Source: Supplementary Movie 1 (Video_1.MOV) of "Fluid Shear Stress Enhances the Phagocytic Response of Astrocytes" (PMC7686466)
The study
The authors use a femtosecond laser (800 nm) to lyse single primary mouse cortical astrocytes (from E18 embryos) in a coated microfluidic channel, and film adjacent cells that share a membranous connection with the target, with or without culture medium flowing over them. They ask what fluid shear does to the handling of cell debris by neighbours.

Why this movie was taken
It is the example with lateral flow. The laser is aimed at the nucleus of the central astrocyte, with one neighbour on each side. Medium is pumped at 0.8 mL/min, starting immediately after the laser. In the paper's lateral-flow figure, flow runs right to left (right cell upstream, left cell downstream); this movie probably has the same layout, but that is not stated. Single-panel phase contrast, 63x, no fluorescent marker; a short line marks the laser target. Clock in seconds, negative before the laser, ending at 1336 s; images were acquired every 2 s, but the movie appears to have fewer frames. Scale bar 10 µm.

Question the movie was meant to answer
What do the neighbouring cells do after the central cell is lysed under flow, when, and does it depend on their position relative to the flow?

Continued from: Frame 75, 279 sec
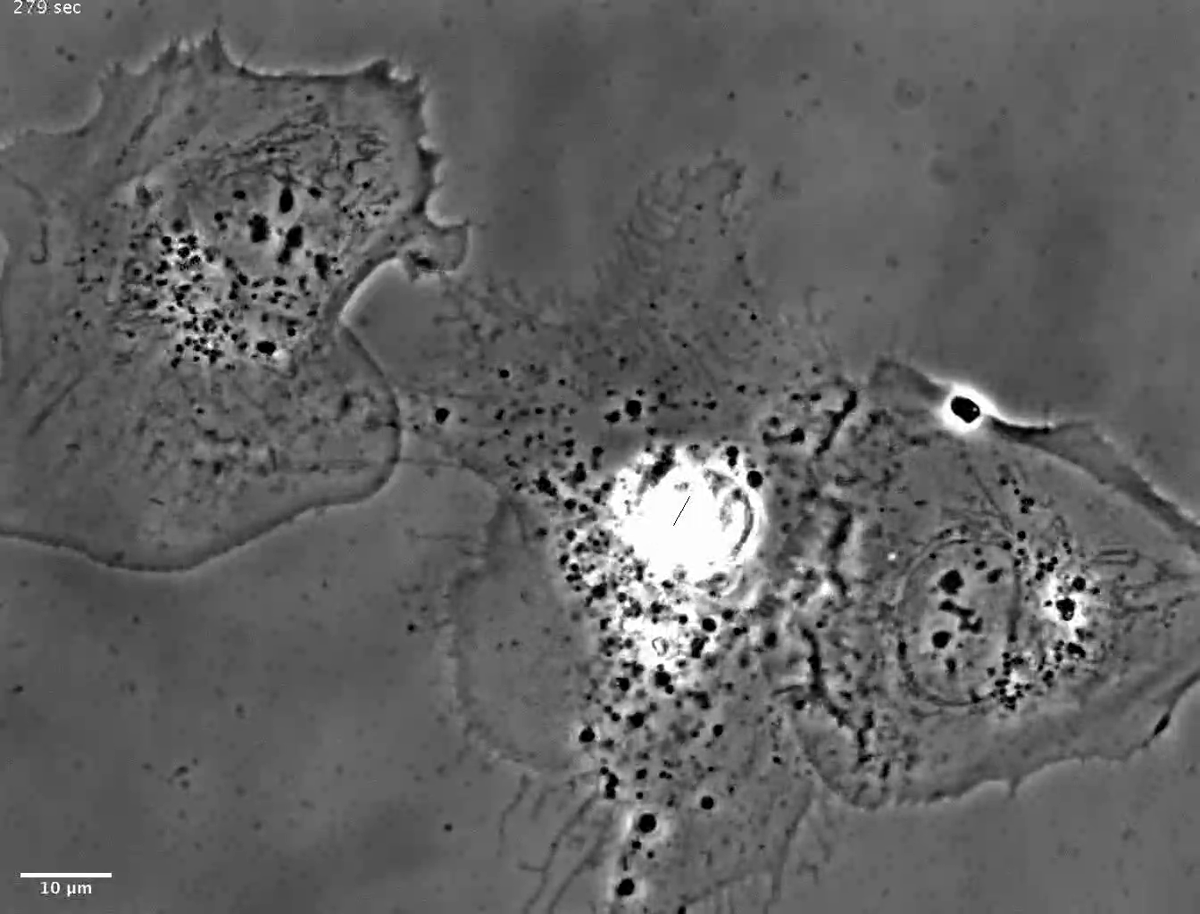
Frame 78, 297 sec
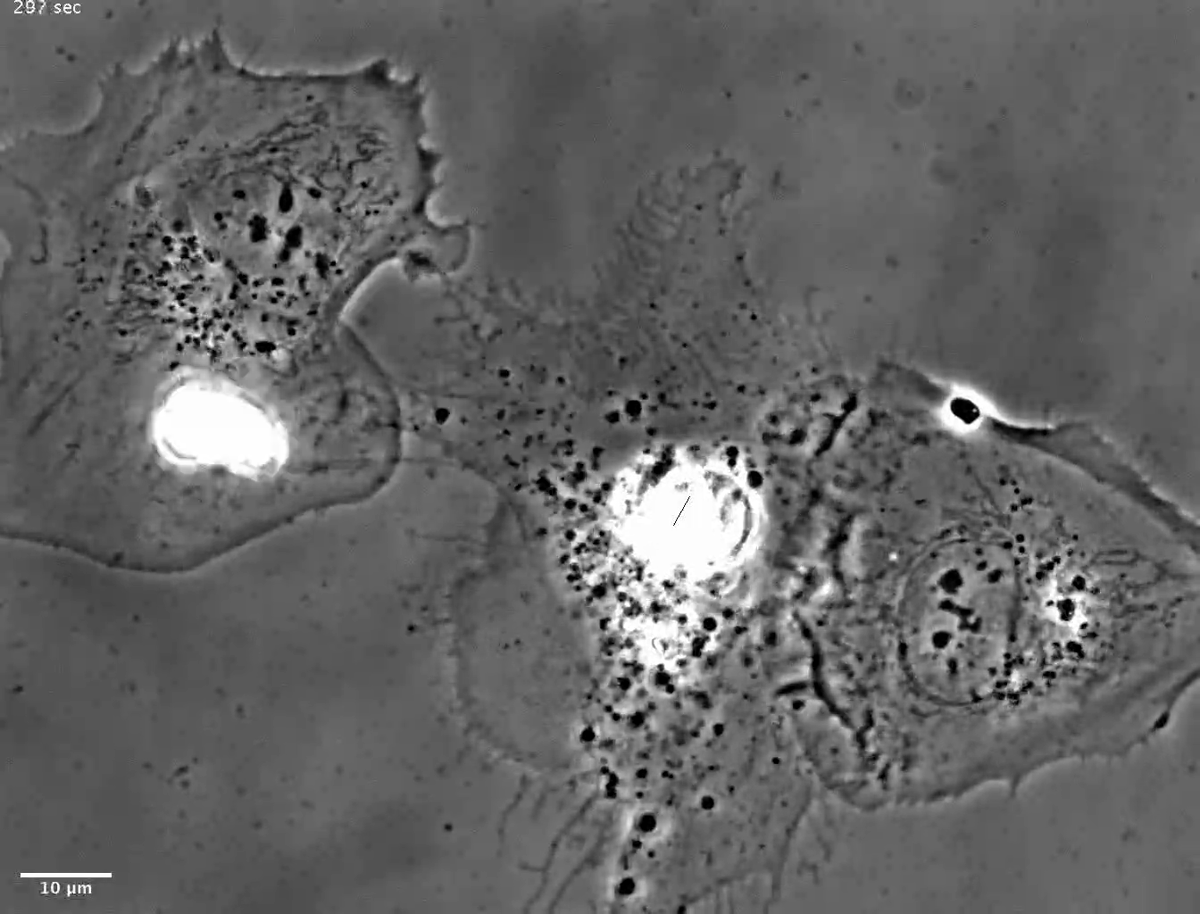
A loose, refractile body, probably a rounded dead cell or debris aggregate, crosses from the right neighbour, over the target, to the left neighbour. It gives the first direct evidence of flow direction here: the right cell is upstream and the left downstream, as the notes presumed. It covers about 80 µm in roughly 10 s with changing outline, as if tumbling or rolling near the channel floor. It did not come from the target, whose nuclear remnant is still in place.

None of the adherent cells visibly responds to its passage. The body does not stick, and the target's granules and the left contact stay put, so the carcass remains anchored even where loose material is carried along.

The upstream neighbour continues ruffling in place: its middle fold fragments while the lower one lengthens and a short dark fold sharpens beside it at the target's edge, probably through local actin remodelling. Its front does not advance, and no debris is visibly enclosed. The downstream neighbour holds its margin.

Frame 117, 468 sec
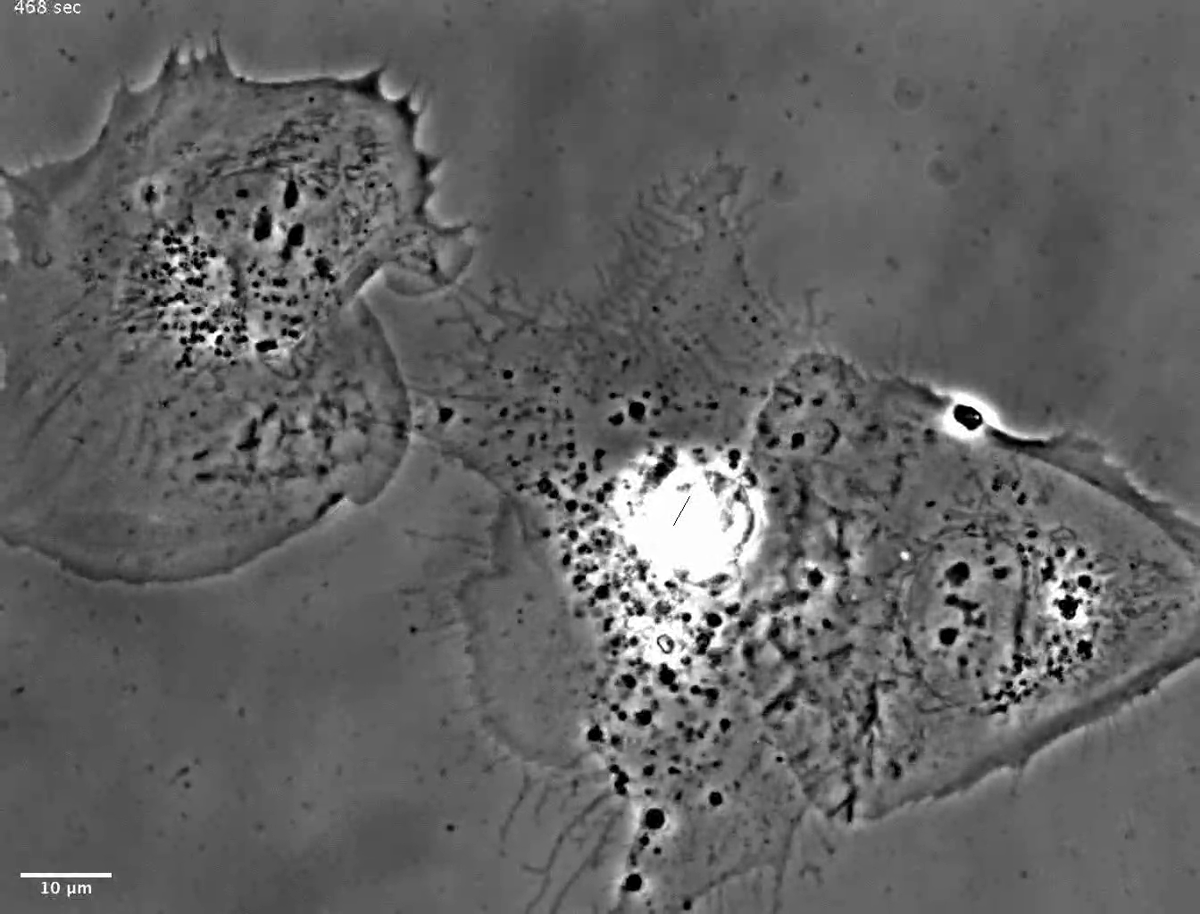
Both neighbours are remodelling and gaining ground, but only the upstream one is consolidating its hold on the carcass. Its long folds fragment between about 350 and 420 s into short, scattered ones, while the upper part of its front rounds into a smooth-edged lobe beside the target's nuclear remnant. That lobe and the lower front gain roughly 2-3 µm, so ruffling is probably giving way to slower spreading. Its free lower margin straightens, consistent with contractile tension. Dark granules overlap the new lobe, but they could lie beneath it; uptake is not shown.

The downstream neighbour polarises more openly. Its cleft-facing margin advances about 2.5 µm against the flow, at roughly 0.8 µm per minute, while its far margin withdraws 3-4 µm; forward actin assembly and rear contraction would do this. Changing folds appear in its lamella by 324 s, and a dense edge fold at 351 s fades. The contact tip itself hardly moves. Soluble debris, shear or the passing body could be the trigger.

The target's remnant and granules stay anchored, but its lower-left lamella recedes about 2 µm, leaving fine fibres.

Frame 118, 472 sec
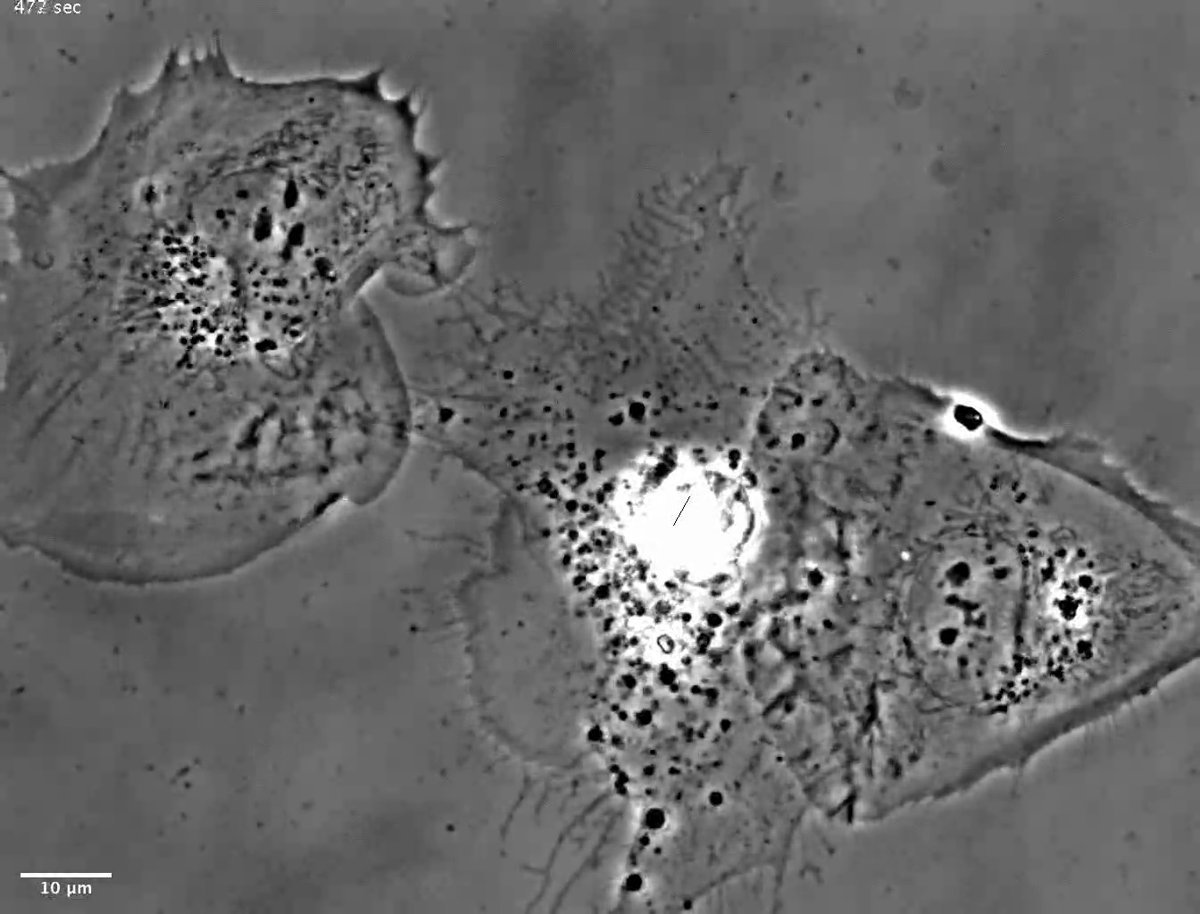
Nothing new happens in these 4 s. The upstream neighbour holds its front over or against the carcass, with only slight changes in the short dark folds between that front and its nucleus. One near the target's granules shifts and sharpens by less than a micron, and the forked fold at the lower corner looks a little crisper. These changes are barely above frame-to-frame flicker, but small actin-driven folds could shift this much in seconds.

The rounded upper lobe, the nucleus and the dark granules overlapping the lobe keep their positions. At this time scale the front is therefore stable, and no cup or vacuole closes around debris. The downstream neighbour's folds, notch and contact are also unchanged.

The target's nuclear remnant and granules stay in place. Flow is not visibly stripping the carcass, so any clearance by the neighbours must be slower than this interval can show.

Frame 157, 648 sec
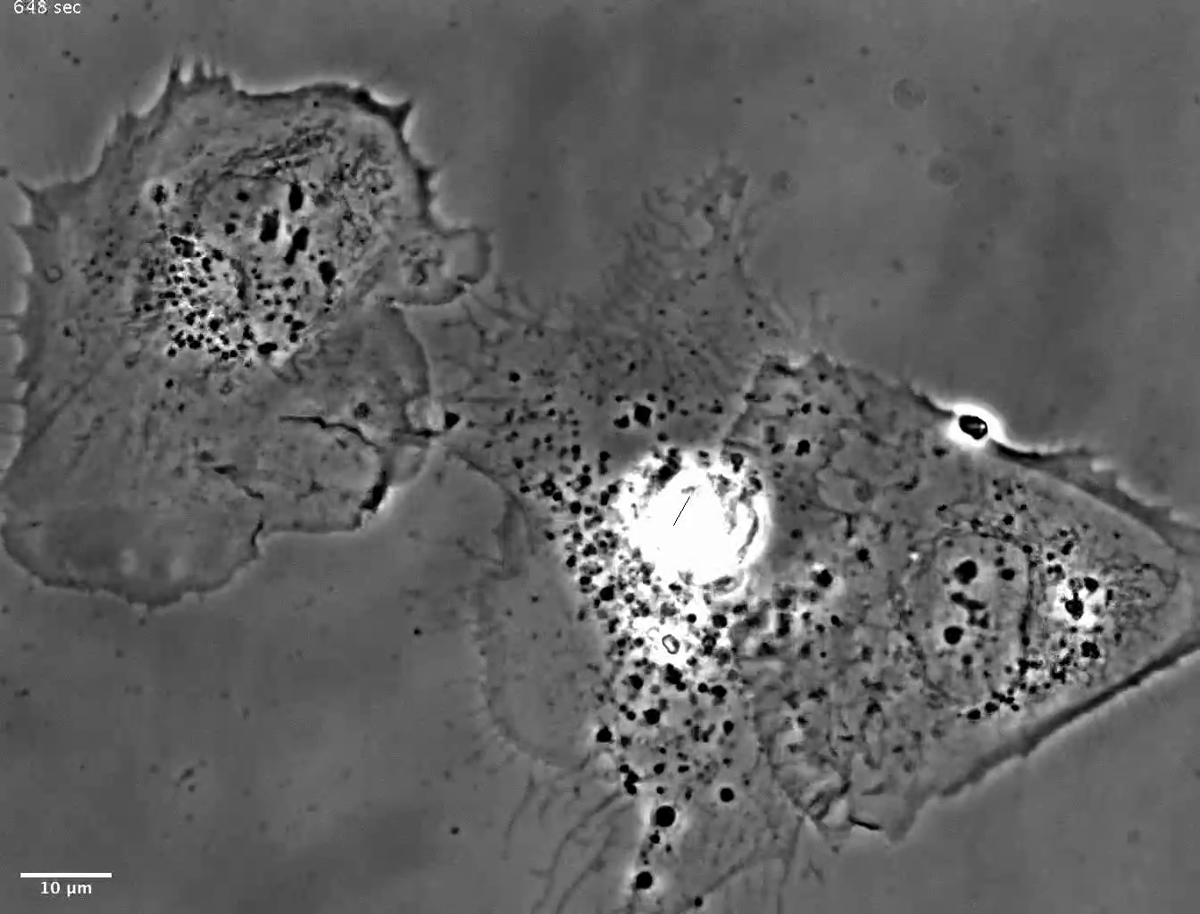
Both neighbours are now spreading toward the target, the upstream cell directly over or under the carcass. Its upper lobe broadens, loses its rounded outline and moves about 3 µm further alongside the nuclear remnant, while its lower corner fills out by a similar amount. Most dark folds behind this front give way to finer texture, though new ones still come and go at the lower corner, so spreading increasingly replaces large-scale ruffling.

The downstream neighbour keeps advancing and reshapes more than before. Its cleft-facing margin gains about another 3 µm toward the target, still against the flow, while its far margin draws in 2-3 µm, leaving concave arcs between fixed points. Below the contact, a small notch in its lower margin becomes, from about 504 s, a step that shifts several micrometres away from the target as a lobe widens. Patchy folds merge into longer ones by 621 s, and at the contact tip the edge gains a little, then folds back as fresh lamella forms beneath it. The response is slower than the upstream cell's, but one cell per side cannot separate flow from contact geometry.

The target's remnant and granules remain anchored, and no closed, debris-filled vacuole is visible.

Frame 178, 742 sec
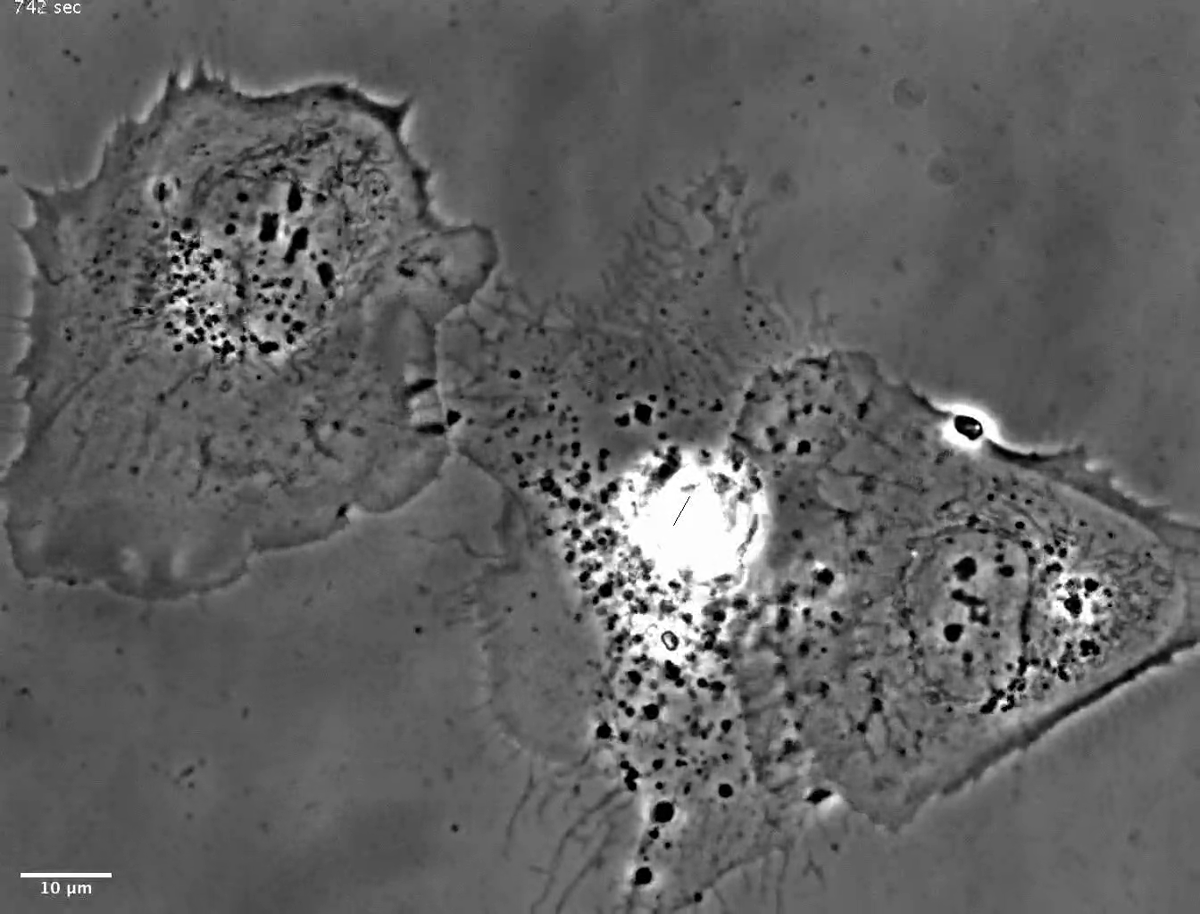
The downstream neighbour speeds up where it meets the carcass. By about 679 s most of its long folds have smoothed out. Its lower lobe fills the stepped margin, and the lamella at the contact tip gains about 4 µm toward the target in some 95 s, roughly three times the pace its cleft-facing margin kept until now. Its front reaches a fixed target granule, and the cleft below its corner lobe is nearly closed. Actin-driven lamellar extension fits this better than drag, since the advance runs against the flow. Its far margin continues to draw in by about 1 µm, as expected in a polarised cell.

The upstream neighbour slows. Its upper lobe rounds again with little gain, while its lower front shifts a few micrometres over or under the target's footprint. The adjoining free corner draws back, leaving a dense, bright-rimmed fold, probably raised or gathered membrane.

The target's remnant and most granules stay anchored, and the slow withdrawal of its lower-left lamella has nearly stopped. Contact or overlap is growing on both sides, but engulfment is not visible.

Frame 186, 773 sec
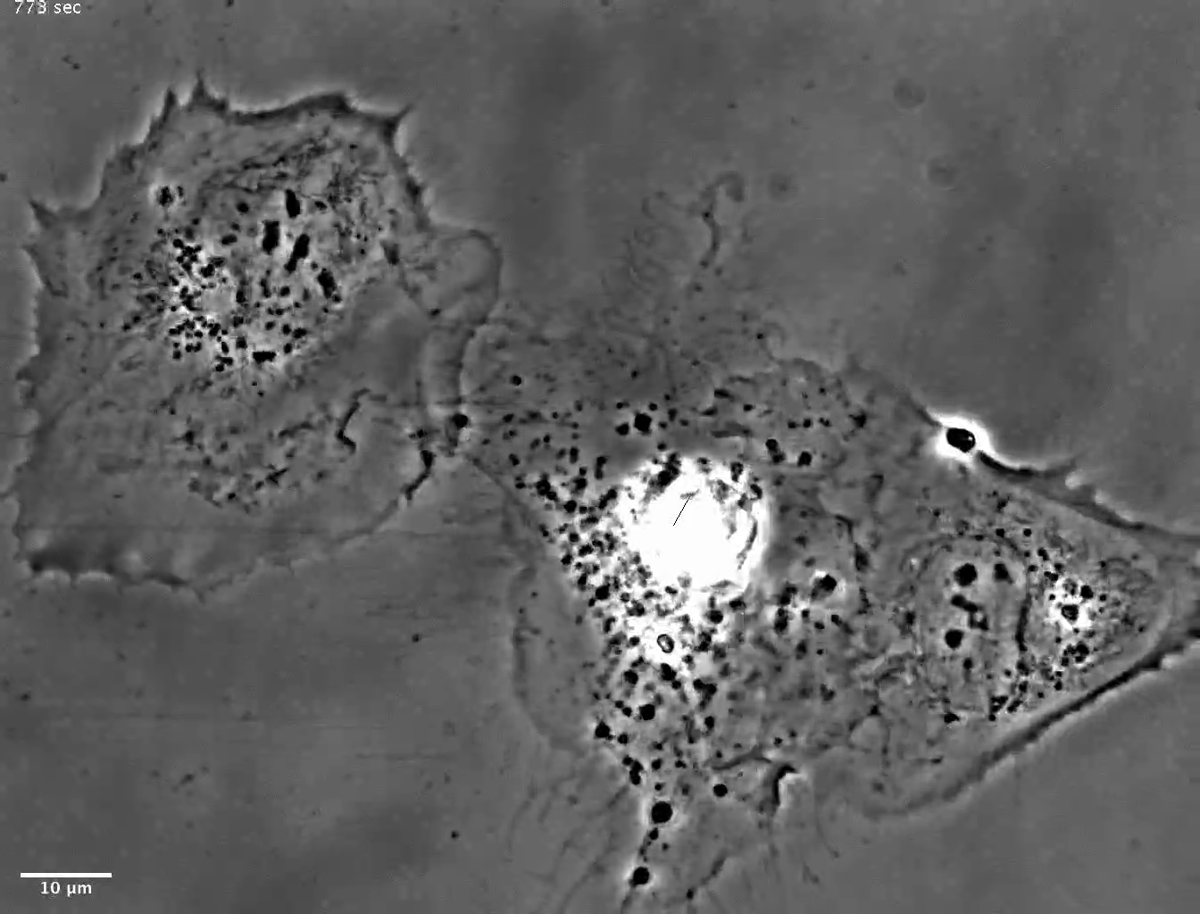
The dead cell's footprint abruptly loses its hold while both neighbours extend onto it. Across a brief loss of focus near 750 s, perhaps a jolt from the flow, the target's lower-left lamella starts to pull back, about 3 µm in under 30 s after a nearly still minute. Over the same time its upper lamella shrinks to a curled strand. Lost adhesion, shear or a pull from the neighbours could explain this.

At 756 s a hairpin-shaped thread about 40 µm long lies downstream of the carcass, doubled along the flow axis; it fades by about 774 s, while a finer thread crosses the downstream neighbour's lamella. These are probably membrane or chromatin drawn out by shear.

The downstream neighbour's main front gains almost 2 µm against the flow and closes most of the cleft. A dense, branched fold has risen along its lower lobe by 756 s, so ruffling has returned, and its far margin draws in about 1 µm. The upstream neighbour's lower front advances a few micrometres, its bright-rimmed fold shifts about 5 µm toward the carcass, and its upper lobe becomes harder to separate from the target.

The remnant and most granules remain; no closed engulfment is visible.

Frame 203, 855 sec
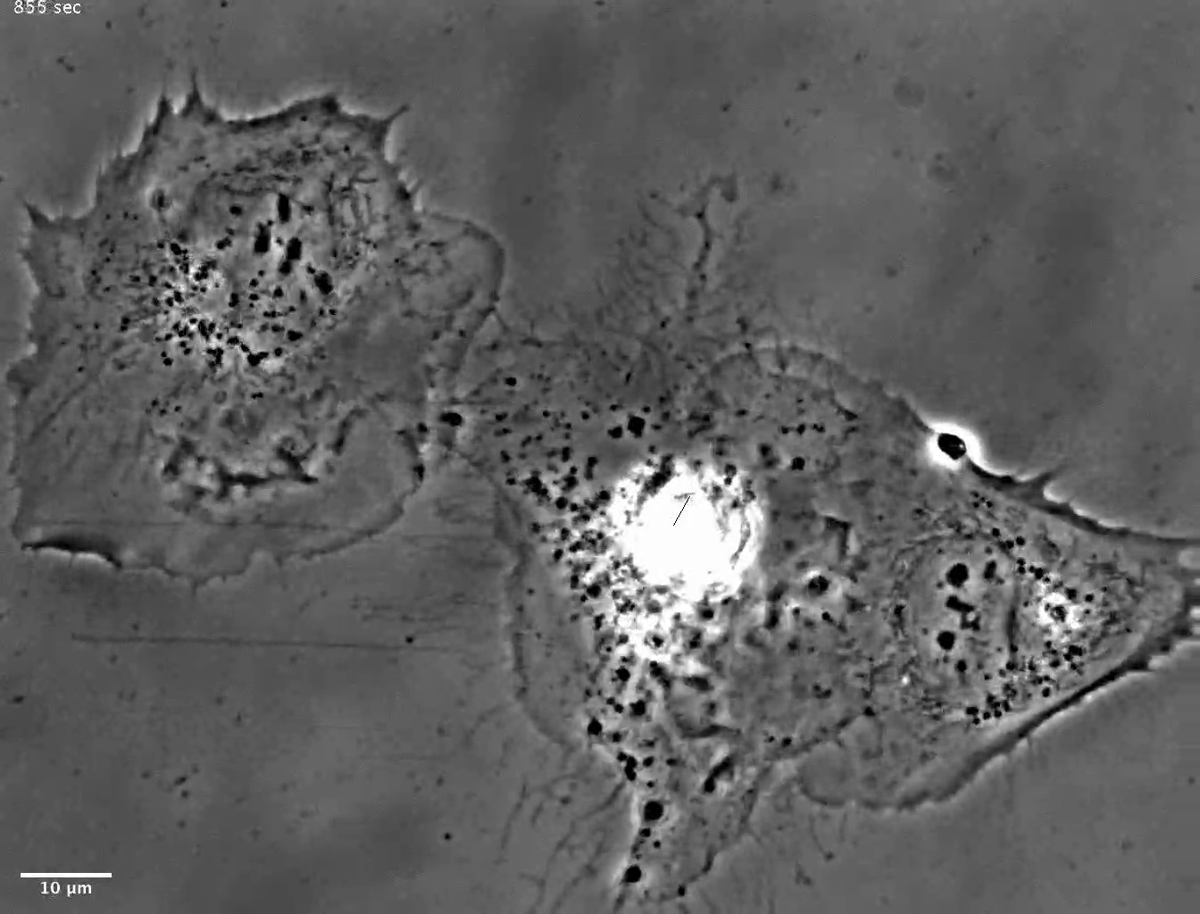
The upstream neighbour is spreading further across the carcass on two fronts. Its upper lobe gains a few micrometres and now arches as a smooth-edged sheet past the nuclear remnant. The bright-rimmed fold at its lower corner flattens by about 819 s, and a thin, rounded lamella then fills part of that notch, as expected if gathered membrane unfolds or actin assembly restarts there. By 841 s, curved dark folds appear among the target's lower granules. They could be ruffles probing debris, but refocusing between 828 and 841 s also blurs those granules, so neither new uptake nor granule loss can be claimed.

The downstream neighbour stops gaining ground at its main front. The folds near its edge give way to a thick crescent ridge well behind a smooth lamella, perhaps dorsal ruffles moving rearward with actin flow. Its corner lobe gains only about 1 µm, while its far margin keeps withdrawing.

The target's footprint settles after its sudden loss. Its lower-left margin recedes about another micron by 800 s, then holds, and its upper lamella does not return: branched fibres remain where the sheet was. By about 819 s a straight strand, eventually nearly 40 µm long, lies downstream of the carcass along the flow axis. The remnant stays anchored near 15 µm, and no closed vacuole is visible.

